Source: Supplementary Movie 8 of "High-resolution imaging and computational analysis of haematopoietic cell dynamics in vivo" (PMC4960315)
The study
The authors use confocal microscopy to film bone marrow through the exposed calvarium (skull bone) of living, anaesthetised mice, and develop software to track haematopoietic cells relative to parts of their microenvironment.

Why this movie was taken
It is part of setting up ways to label elements of the marrow environment with injected antibodies and probes, here tissue macrophages. The mouse expresses dsRed from a ubiquitous promoter (red), which serves as a general counterlabel or 'backlight' for microenvironment cells. White is an Alexa Fluor 647-conjugated anti-F4/80 antibody, given 15 min before imaging to mark tissue macrophages. The caption mentions no transplanted cells or injury. Single panel; the printed clock (h:min:s) runs from 00:00:10 to 01:32:43, with scans about 10 s apart (some time points may be missing or repeated in the file). Scale bar 140 µm. The paper does not name the dark areas in the frames or state the imaging depth for this movie.

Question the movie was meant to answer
What can be seen of F4/80-labelled cells in living bone marrow over time, including their location, shape and any movement?

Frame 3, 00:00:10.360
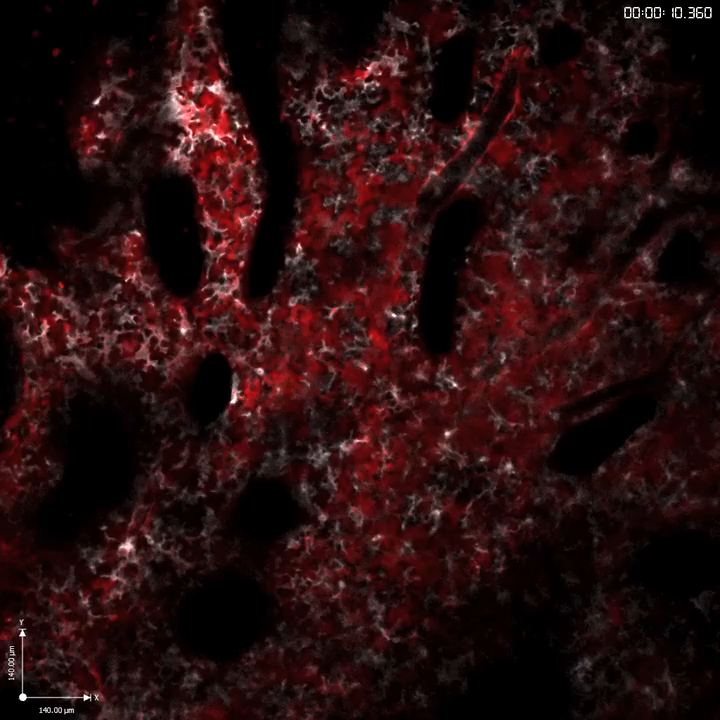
Living calvarial marrow fills the cavities inside the skull bone, where blood-forming cells develop among vessels, stroma and resident macrophages. In other studies, these macrophages engulf dying cells and the nuclei expelled by maturing red cells, recycle iron, and help keep stem cells in the marrow. F4/80 sits on the macrophage surface, so the injected antibody can outline fine processes. Marrow sinusoids are leaky, which probably explains how it reached the tissue within 15 minutes.

At the start, F4/80-positive cells already form a dense, widespread population. Many are stellate, with thin branches threading between dsRed-expressing cells and almost meeting neighbouring branches, a shape suited to sampling many cells without travelling. Some lie along the edges of the dark spaces, and others near a tubular structure with dsRed-positive walls, probably a blood vessel. The smooth-edged spaces lacking both labels are probably bone, though large vessel lumens remain possible. Labelling is strongest in one marrow strip between two such spaces, but depth and antibody access could produce this as readily as cell density.

No injury or transplant is mentioned, so this approximates resting marrow. The time series will test whether macrophage bodies stay anchored and whether their processes move; one frame cannot show either.

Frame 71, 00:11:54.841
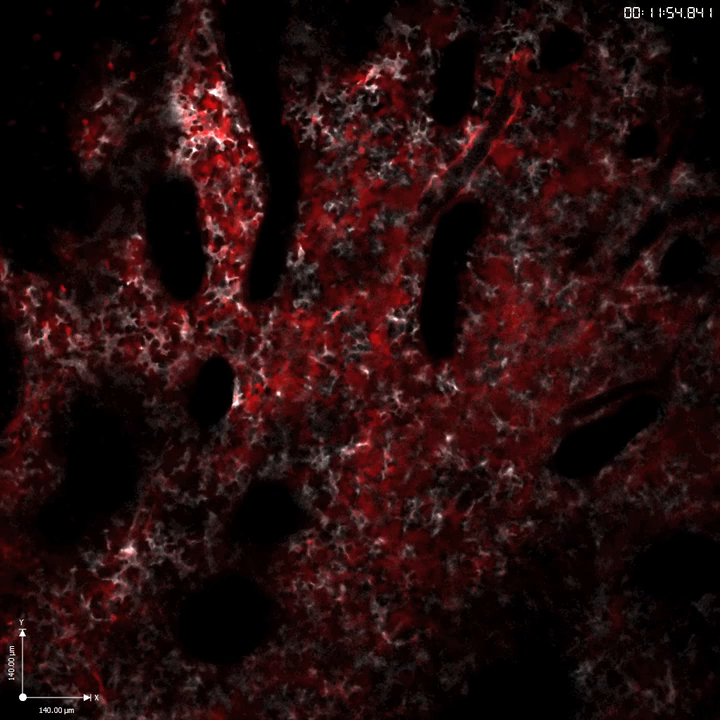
The resident macrophages hold their positions over these 12 minutes. Recognisable F4/80-positive cells, such as those against the small oval space and the bright group lower in the marrow, keep the same neighbours and branched outline. The displacement of about 7 µm is shared by macrophages, dsRed-expressing tissue and the edges of the dark spaces, so the tissue shifted as a whole and the cells did not crawl.

The tubular structure is a working vessel: dsRed-positive cells flash inside its lumen for a single scan and are gone in the next, as circulating blood cells would be. Similar flashes trace a fainter track on its far side, so blood flows there too. None is detected in the smooth-edged dark spaces, which favours bone; in the same study's bone-probe movie, Osteosense outlines similar spaces.

In the densely labelled strip, some fine F4/80-positive processes and the dsRed-positive cells between them look rearranged. Processes may be extending or retracting, but a slight focus shift would look similar. F4/80 still outlines branches, though somewhat more dimly in places, so wholesale antibody uptake is not evident.

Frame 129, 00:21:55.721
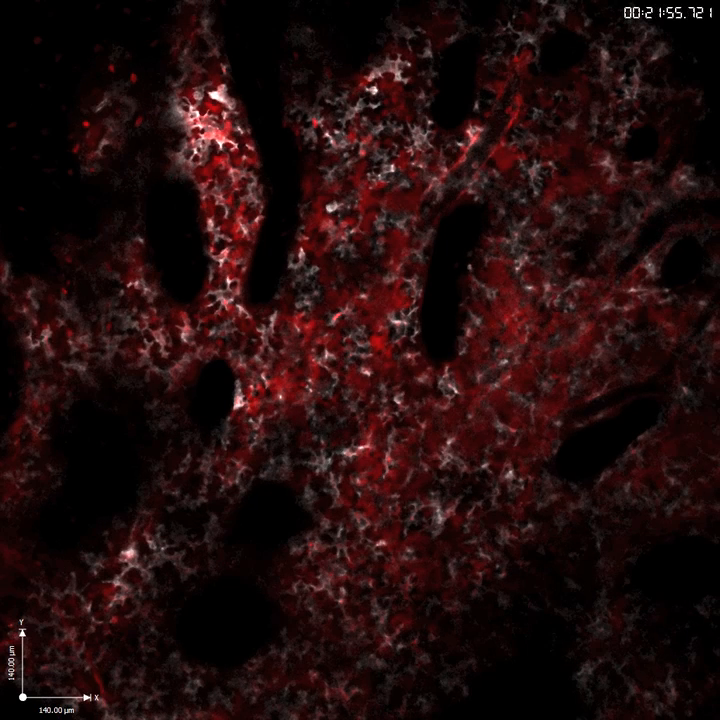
Most of the resident macrophages stay anchored for another ten minutes. Branched F4/80-positive cells beside the small oval space and in the lower marrow keep their places, which strengthens the view that they serve their surroundings by contact and not by patrolling.

Against this stable network, one F4/80-positive cell in the marrow to the side of the densely labelled strip changes its appearance in place. It was branched at the start; by about 14 minutes its label forms a small ring with a dim centre, and by about 19 minutes this has become a compact, bright body roughly 20 µm across. No cell arrives from elsewhere. The macrophage could be rounding up, wrapping a neighbour or gathering antibody-bound F4/80 internally, but another intense patch builds up at the strip's upper end and smaller ones appear in nearby marrow while fine detail shifts around them, so a slow change in focal depth fits at least as well. Processes still outline their neighbours, so any uptake of antibody is not general.

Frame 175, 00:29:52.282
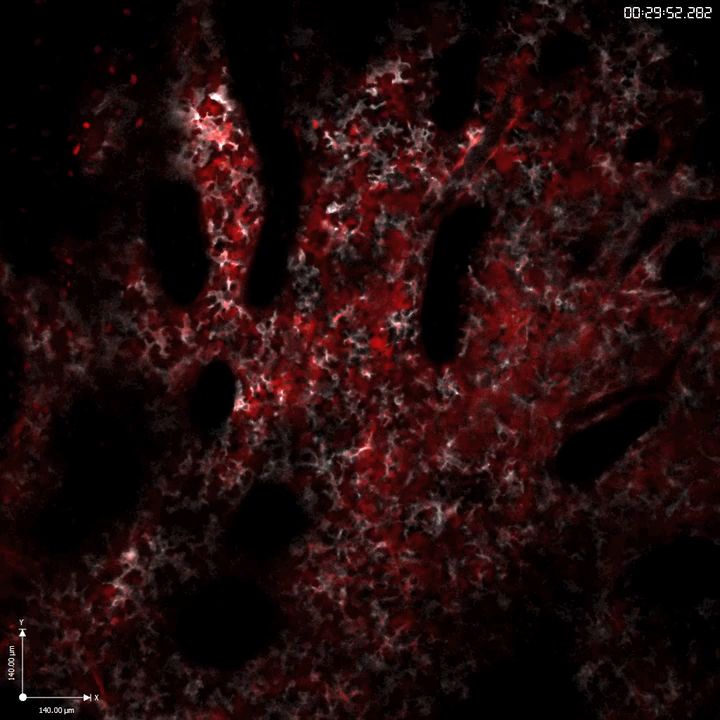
The resident macrophages keep their territories for another eight minutes, with stellate cells below the densely labelled strip and in the central marrow still among the same neighbours. The bright body beside the strip stays put but loses its compact outline, becoming elongated and lobed with small F4/80-positive points beside it. This argues against a simple, stable rounding-up, though a macrophage changing shape and a different slice through it remain hard to separate.

In the marrow beyond that strip, more branches become sharply outlined, while the marrow on the strip's other side dims in both F4/80 and dsRed, to about half its starting level. Loss of both markers there favours a gradual change in depth or tilt over local antibody uptake. In the nearly unlabelled region beyond it, small, separate dsRed-positive bodies now stand out, probably cells embedded in bone as the plane leaves marrow.

In the central marrow, a small F4/80-outlined ring, roughly 10 µm across, is clear by about 23 minutes and persists. It could be a process wrapped around a cell, as in engulfment, or a rounded F4/80-positive cell coming into view; no cargo is seen being taken in.

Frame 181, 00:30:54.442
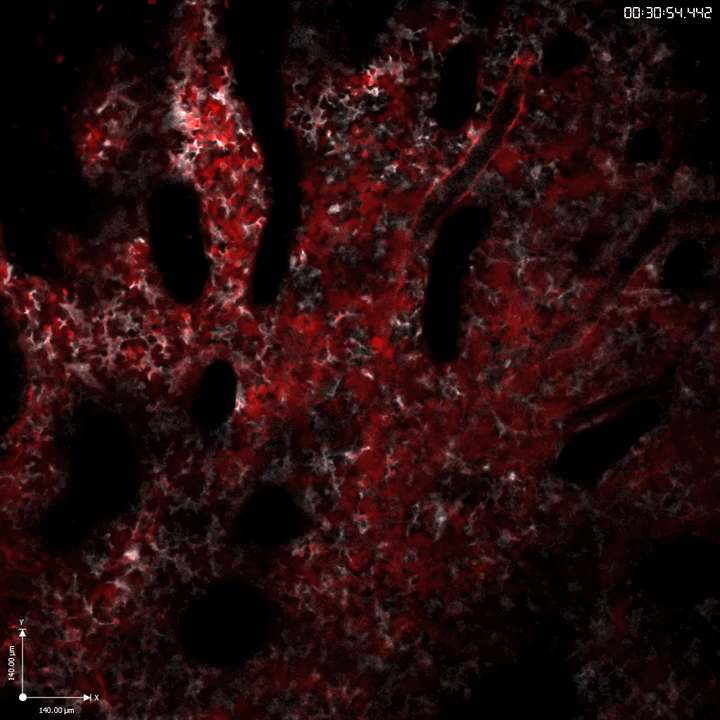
The macrophages of an earlier plane come back into view. After a brief disturbance about 40 seconds earlier, the picture switches part-way down the scan at 00:30:44, and the next scan completes the switch. This speed and sharp boundary fit a refocus or tissue jolt, not cells growing or migrating. The plane now matches best the one seen between about 9 and 19 minutes, so the slow drift has been undone, as an operator refocusing would do.

That return allows a comparison. The marrow on the strip's other side, which had dimmed, is again full of branched F4/80-positive cells wrapped around dsRed-positive neighbours, in largely the earlier pattern. Its fading was therefore mostly loss of focus, not antibody uptake or cell departure, and the main branches have stayed in place for some 20 minutes. Finer details match less closely, but imperfect return of depth or tilt could explain this.

The vessel again shows two parallel dsRed-positive walls along its lumen. The main smooth-edged spaces persist with slightly altered outlines, so they extend through depth, as bone probably would.

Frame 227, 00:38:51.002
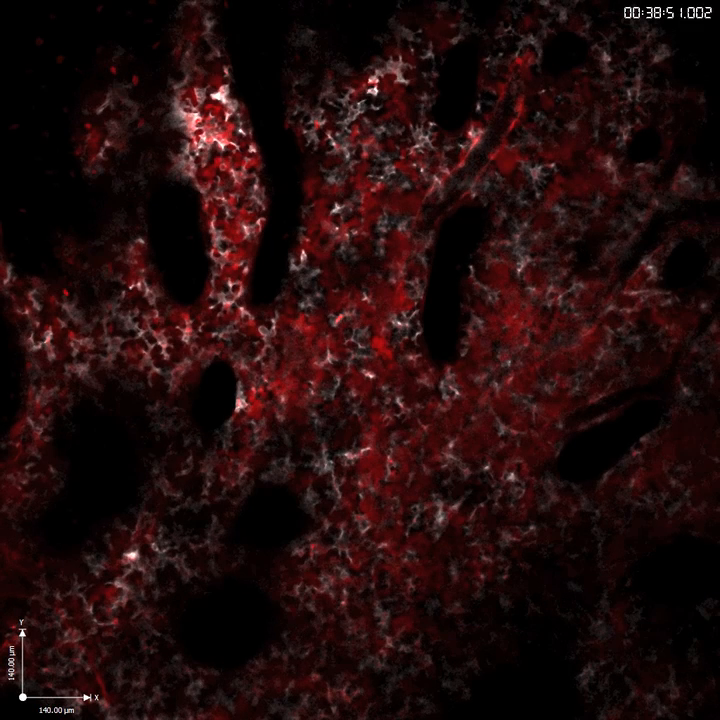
The macrophage network holds its places over these eight minutes, with the F4/80-positive cells against the small oval space and the bright group in the lower marrow keeping the same neighbours. No macrophage can be followed crawling.

The marrow on the strip's other side, restored by the jump, fades again, gradually and in both F4/80 and dsRed. The strip itself gains a sharper mesh of F4/80-positive branches around dsRed-positive cells, and intense patches build up again at its upper end and in the marrow beside it. This resembles the sequence before the jump, so the tissue is probably drifting slowly through focus again. That weakens the earlier suggestion that those bright bodies were macrophages rounding up or gathering antibody.

The mesh does show how closely the branches enclose individual marrow cells, a layout suited to nursing or clearing them. A dsRed-positive ring inside the strip could be a cell with a dim interior or a small vessel in cross-section. No engulfment is seen.

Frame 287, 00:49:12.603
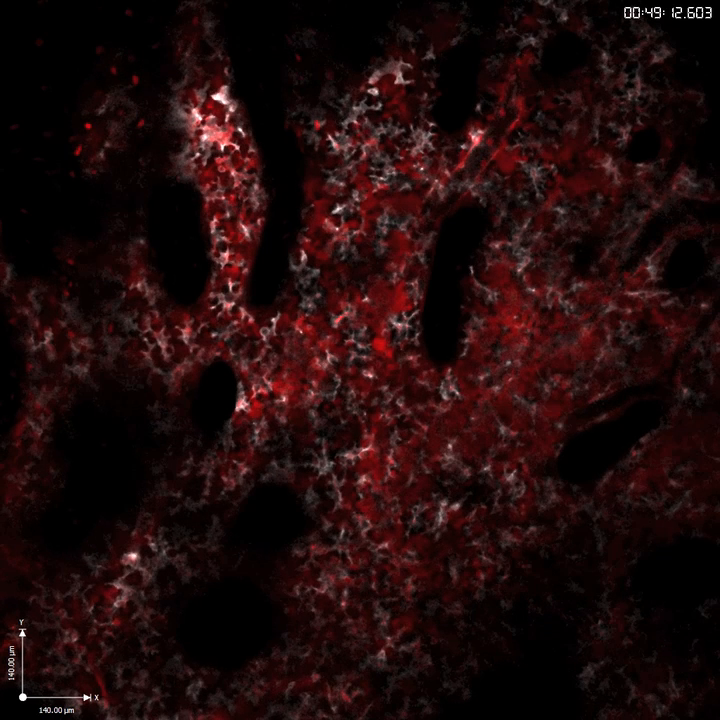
The macrophages again stay put for ten minutes: branched F4/80-positive cells just below the densely labelled strip keep their arms and neighbours, even as the marrow beside them fades. Retaining the same branch pattern for this long suggests that at least the main processes are stable, perhaps held by adhesion to the cells they enclose. Finer tips cannot be judged.

The fading is gradual, affects both F4/80 and dsRed, and is concentrated on the strip's other side, while F4/80-positive branches sharpen in the marrow across from it. That fits continued tilt or drift through depth.

In the nearly unlabelled region beyond the fading marrow, small, separate dsRed-positive bodies without clear F4/80 stand out again. Most lie within a few micrometres of where bodies stood before the first depth shift, so they are fixed cells that the drifting plane has found a second time. They are probably osteocytes embedded in bone, though other stationary cells remain possible. The dsRed-positive ring within the strip persists, so it is a lasting structure, and no engulfment is seen.

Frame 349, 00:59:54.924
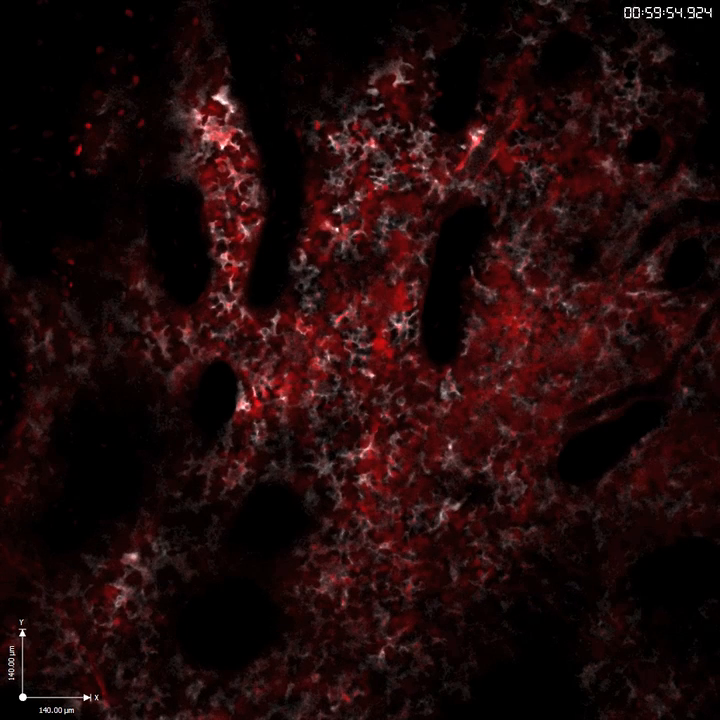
The macrophages remain sessile through this interval. Branched F4/80-positive cells just below the densely labelled strip and against the small oval space keep their sites among the same neighbours, now for about half an hour since the focal jump. In the strip, F4/80-positive branches still enclose dsRed-positive cells, and I cannot trace any macrophage body travelling. Small differences in the mesh could come from branches extending or retracting, or from neighbours shifting in the gaps, but the plane is still changing.

The marrow on the strip's other side keeps losing both labels, while more small dsRed-positive bodies appear in the unlabelled region beyond it. Three-quarters of those seen just before the 31-minute shift are back at the same spots, far more than chance would give, which adds support for osteocytes in bone without proving it. The vessel's walls also change outline, with the stretch near its bright F4/80 patch becoming more prominent, as expected if the plane cuts the tube differently; vessel remodelling is unnecessary to explain this.

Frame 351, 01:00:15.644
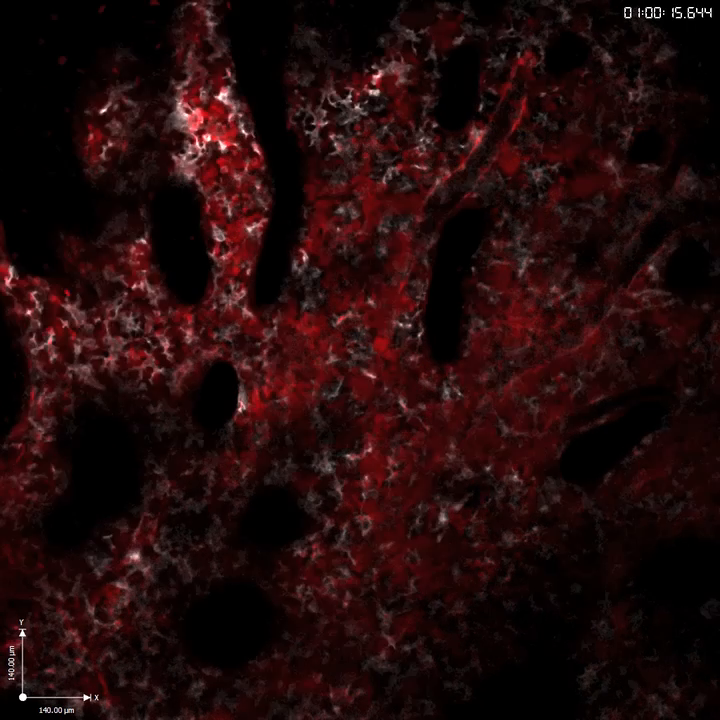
The macrophage network returns to an earlier depth, as it did near 31 minutes. Most of the switch occurs within one roughly 10-second scan and the next completes it, far too fast for macrophages to grow or migrate, so this is a refocus or tissue jolt. The plane now best matches the one seen between about 31 and 35 minutes, just after the previous reset, which again fits an operator correcting slow drift.

The marrow on the strip's other side, which had been fading, immediately shows branched F4/80-positive cells enclosing dsRed-positive neighbours, so its macrophages had not left or lost their antibody. Most of the small dsRed-positive bodies beyond it disappear, and a pocket of marrow with F4/80-positive processes appears among their former positions. Bone lying over or under marrow would produce this, which keeps osteocytes plausible.

At matched depth, the main branches return but the finer pattern agrees less well with the view an hour ago than with that half an hour ago, for both F4/80 and dsRed. Cells and fine branches may be rearranging slowly; an imperfect match of depth or tilt could also contribute. The vessel and its fainter neighbour show dsRed-lined walls again.

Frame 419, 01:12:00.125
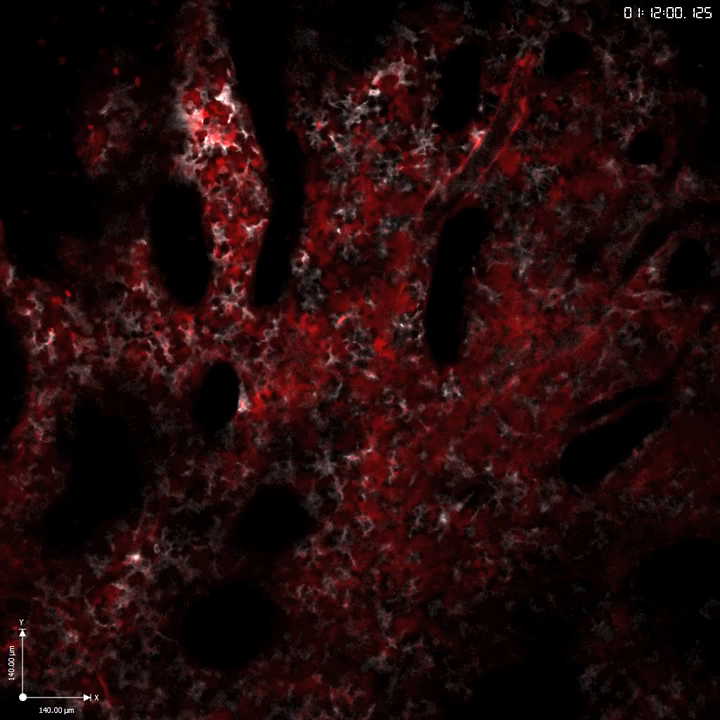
The resident macrophages stay at their posts for another 12 minutes. F4/80-positive cells in the marrow below the densely labelled strip, against the small oval space and beside the vessel wall keep their sites, and no cell body can be followed travelling. Fine branches are still outlined about an hour and a half after antibody injection. Overall F4/80 signal has nevertheless fallen by over a quarter since the start, against about a tenth for dsRed. An anti-VE-cadherin label in a companion movie fades by a similar amount, so bleaching or general loss of label explains this without macrophage uptake, though some uptake could go unnoticed.

Just across the bone-like space from the strip, an F4/80-positive cup that has been visible since early in the movie gradually looks closed into a ring around a dim space about 12 µm wide, the size of a marrow cell. This could be a process wrapping a neighbour, but slow depth drift, which again dims the pocket on the strip's other side in both labels, could close its outline too.

The patch against the vessel could be a perivascular macrophage, well placed to sample the blood flowing past, but no uptake is visible.

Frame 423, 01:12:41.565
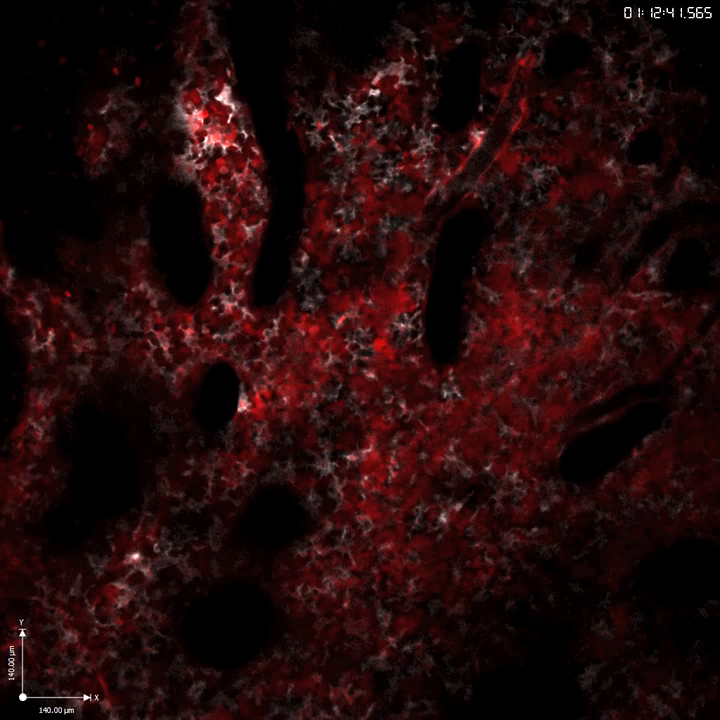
The macrophage network is again starting to be sampled at a different depth, as it was near 31 and 60 minutes. Cells above a sharp boundary, including those in the upper part of the densely labelled strip and beside the vessel, look almost unchanged. Below it, within this last scan, dsRed-expressing central marrow brightens and many F4/80-positive branches toward the lower marrow become fainter or less complete. The fainter dsRed-lined vessel is also cut off at that boundary. Cells cannot remodel along such a line in about ten seconds, so a refocus or small tissue jolt is the likely cause.

The F4/80-positive patch beside the small oval space and the bright cell in the lower marrow remain in place, giving no sign of macrophage migration. The brighter dsRed does not show promoter activation, and the fainter branches do not show retraction. Whether the upper marrow also switches depth is not yet visible.

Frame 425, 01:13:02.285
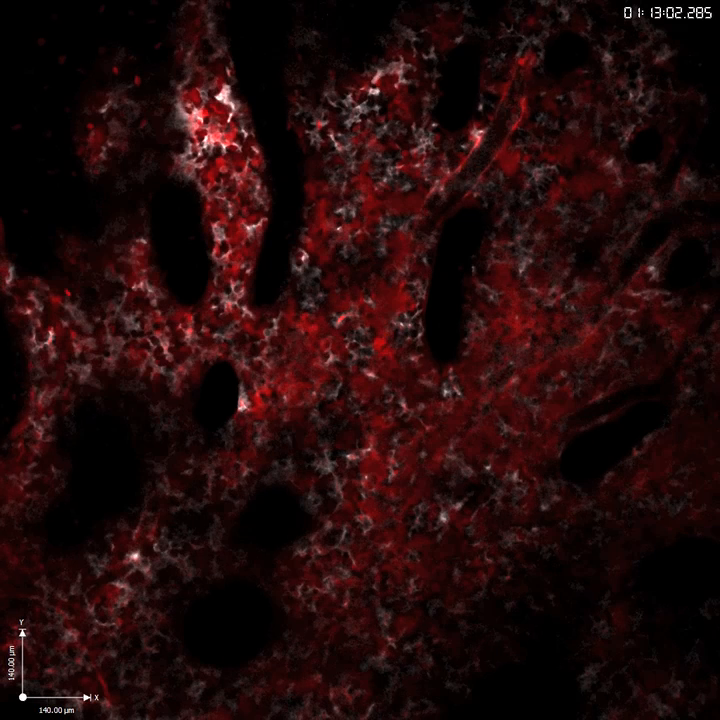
The macrophage network is resampled at a slightly different depth, and the upper marrow answers the open question: it shifts only modestly. Over about 20 seconds, the lower part of the marrow on the densely labelled strip's other side regains F4/80-positive branches and dsRed-expressing neighbours. Nearer the top, the strip's mesh, the vessel walls and the small dsRed-positive bodies change less, so this shift is smaller than those near 31 and 60 minutes.

The central dsRed brightening is already about half gone, and the fainter dsRed-lined vessel becomes continuous across the former boundary. A rise and fall this fast cannot be gene expression, and fits tissue moving through focus and settling, after a refocus or a small jolt.

Macrophages against the small oval space and in the lower marrow keep their sites. The F4/80-positive ring just across the bone-like space from the strip blurred during the disturbance and sharpens again in the same place. It is therefore not new, and still gives no evidence of engulfment.

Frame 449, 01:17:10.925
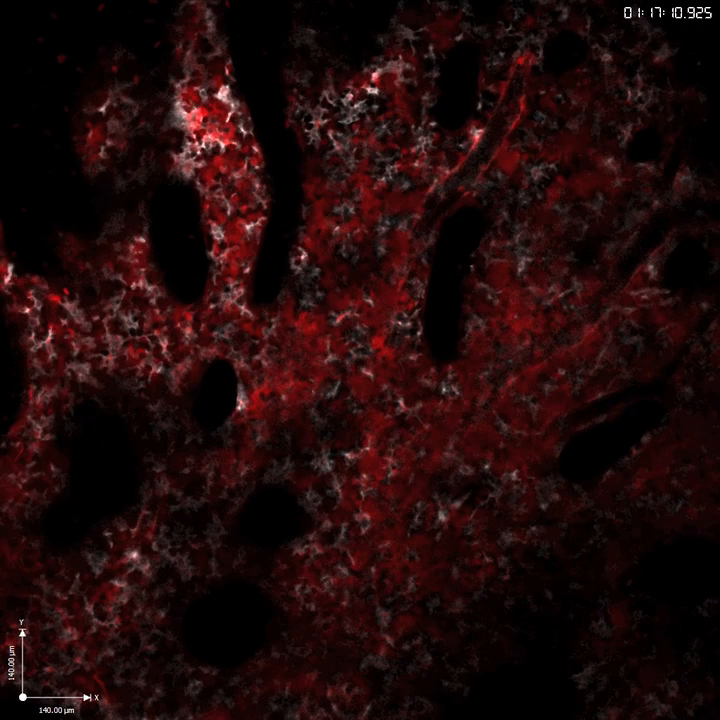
The resident macrophages stay in place for another four minutes. Branched F4/80-positive cells in the marrow just below the densely labelled strip keep their arms and neighbours, those against the small oval space hold their site, and no cell body can be followed crawling. The F4/80-positive ring across the bone-like space from the strip also persists, so it is a lasting structure, but no cargo enters it.

In the small marrow pocket on the strip's other side, F4/80-positive branches gradually become clearer, while several isolated dsRed-positive bodies nearby fade. This reverses the trend before the last shift, so the plane is probably settling back into marrow there; new macrophage growth is unnecessary to explain it.

At the marrow edge below that pocket, a dsRed-positive body brightens beside one that is already bright, until by about 75 minutes the two are nearly equal. It had been at the same spot in the earlier views of this depth and dimmed as the plane drifted, so it is a stationary cell coming back into focus and not a mobile blood-forming cell arriving.

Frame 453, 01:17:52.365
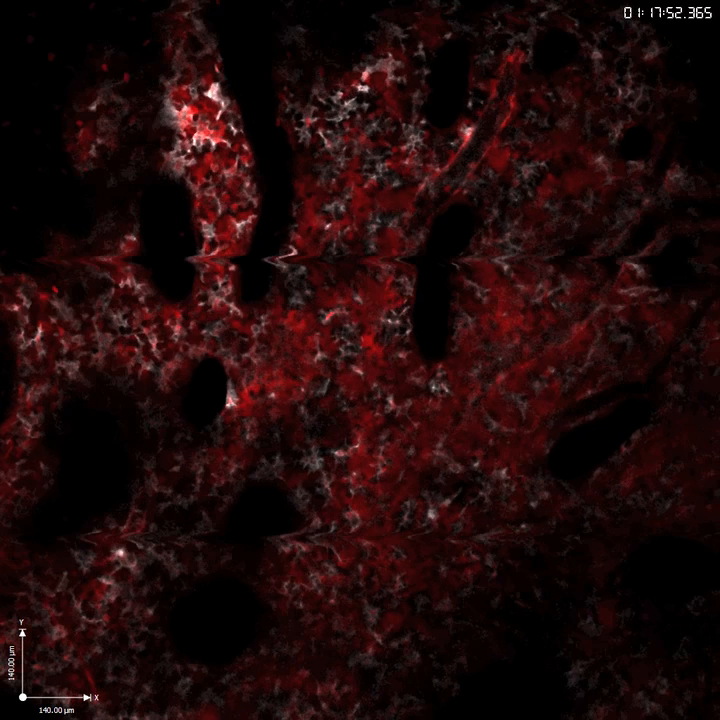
The macrophages stay anchored while the tissue holding them begins to jerk, probably with deep breaths or gasps of the anaesthetised mouse. F4/80-positive branches, dsRed-expressing cells and the edges of the bone-like spaces are all sheared together into narrow zigzag bands. The first jerks come 7 to 10 seconds apart, one per scan; then each scan carries two, roughly 4 seconds apart. Each lasts a fraction of a second and largely reverses, far faster than cell crawling. For the past three-quarters of an hour the tissue had carried only a nudge of under 1 µm every 1.2 to 1.4 seconds, slowly lengthening, a pace that may be ordinary breathing. The jerks are larger, slower and less regular. Muscle twitching or movement of the mount could also cause them, and breathing was not recorded.

The marrow also settles about 20 µm to one side, carrying macrophages and their neighbours together. Cells against the small oval space and in the lower marrow keep their sites, so no migration is involved. The bright chevron across from the strip is the F4/80-positive ring distorted by a jerk, not a new process.

